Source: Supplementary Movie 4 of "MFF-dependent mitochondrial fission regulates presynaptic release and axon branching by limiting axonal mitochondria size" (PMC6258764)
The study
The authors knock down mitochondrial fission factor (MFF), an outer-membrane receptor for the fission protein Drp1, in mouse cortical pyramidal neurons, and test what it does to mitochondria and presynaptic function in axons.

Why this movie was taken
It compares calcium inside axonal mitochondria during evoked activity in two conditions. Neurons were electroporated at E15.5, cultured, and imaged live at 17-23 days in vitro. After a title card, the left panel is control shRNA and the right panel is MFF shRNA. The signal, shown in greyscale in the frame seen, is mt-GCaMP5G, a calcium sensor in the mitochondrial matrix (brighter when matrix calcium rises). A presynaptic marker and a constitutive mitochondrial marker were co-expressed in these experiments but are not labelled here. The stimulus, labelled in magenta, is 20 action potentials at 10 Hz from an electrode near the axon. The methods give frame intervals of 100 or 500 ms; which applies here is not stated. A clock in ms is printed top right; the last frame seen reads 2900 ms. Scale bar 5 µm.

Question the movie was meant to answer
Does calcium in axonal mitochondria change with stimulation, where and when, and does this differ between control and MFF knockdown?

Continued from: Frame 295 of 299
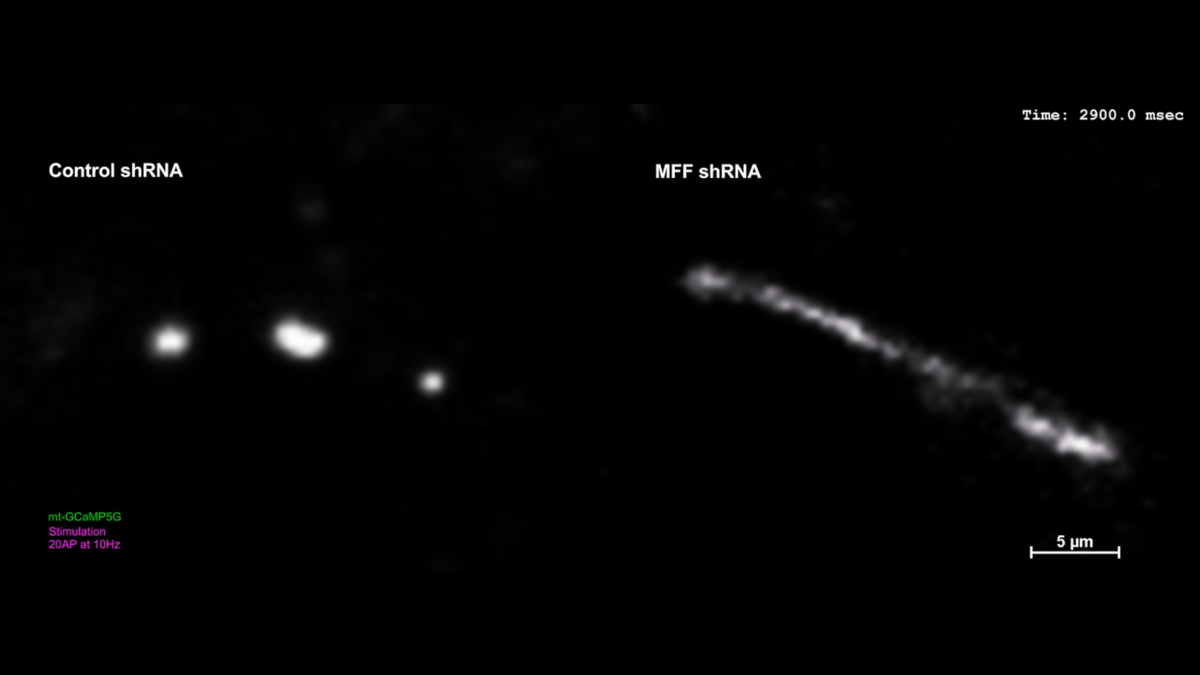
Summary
Spikes open calcium channels at presynaptic boutons, and nearby mitochondria take up some of that calcium through the uniporter, then extrude it more slowly. MFF normally recruits Drp1 to keep axonal mitochondria short. At 0 ms matrix calcium is low in both axons: mt-GCaMP5G is dim in separate control mitochondria and in faint patches of the knockdown axon. Stimulation is marked from 600 ms, when one end of the knockdown stretch is already starting to brighten. That end segment, about 7 µm long, loads mostly between 800 and 1000 ms. The other 20 µm or so glows faintly from 700 to 900 ms, then rises steeply, first beside the segment and last in its outer half, and levels off by about 1500 ms. Three control mitochondria load in place on different schedules: the smallest levels off by about 1400 ms, the largest by about 1800 ms and the third by about 2000 ms. Dim spots off their line stay near rest. By 2100 ms import is probably roughly balanced by extrusion and buffering, because the signal plateaus during the train. Both axons remain loaded at 2900 ms, a few hundred milliseconds after the last spike should have fired, so the movie ends without showing recovery.

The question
The movie answers partly. Matrix calcium clearly rises with stimulation in both conditions: compare 0 ms (frame 121), 700 ms (frame 163), 1400 ms (frame 205) and 2100 ms (frame 247). The location differs. Control calcium stays in separate mitochondria about 1 to 3 µm long, whereas the knockdown signal fills roughly 27 µm of axon. This fits longer mitochondria absorbing more calcium in total, but a dim stretch, which never goes dark once loaded, leaves it open whether this is one organelle. In a companion movie of the study, a single knockdown mitochondrion is roughly 14 µm long, so one or two long organelles are plausible. Peak concentration cannot be compared, because the largest control mitochondrion is clipped and expression and display may differ. Recovery is not recorded (frames 289 and 295), as expected if extrusion takes about 20 s (PMC13538658). One axon per condition, with no cytosolic calcium or release signal, cannot establish the presynaptic effect.

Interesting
Knockdown matrix loads in order. The steep rise starts at one end and advances nearly 15 µm in about a third of a second; the outer 10 µm then rises almost together. The order is clear, its cause uncertain. Diffusion inside a buffered matrix is probably too slow, and the shaft glows faintly before the steep rise, so entry at many sites with different local calcium, or separate mitochondria loading in sequence, seems likelier. Faster imaging with bouton and cytosolic calcium markers could locate entry; photobleaching part of a matrix fluorophore would test continuity.

Dim control spots hardly respond while their neighbours load. They may lie away from a bouton, have less uniporter or MICU3, be depolarised, or belong to an axon that did not fire. The difference is clear, but the examples are few and faint. Bouton labelling, cytosolic calcium, a membrane-potential dye and later MICU3 staining would separate these.

Knockdown matrix calcium plateaus by about 1500 ms, with roughly half the train left, while two control mitochondria go on loading for 300 to 500 ms. Phosphate buffering, extrusion or declining calcium entry could limit it, as could sensor saturation. The plateau is probably real on the unclipped shaft; the mechanism is a guess. Longer trains with a lower-affinity sensor, and blocking the sodium-calcium exchanger, would test it.

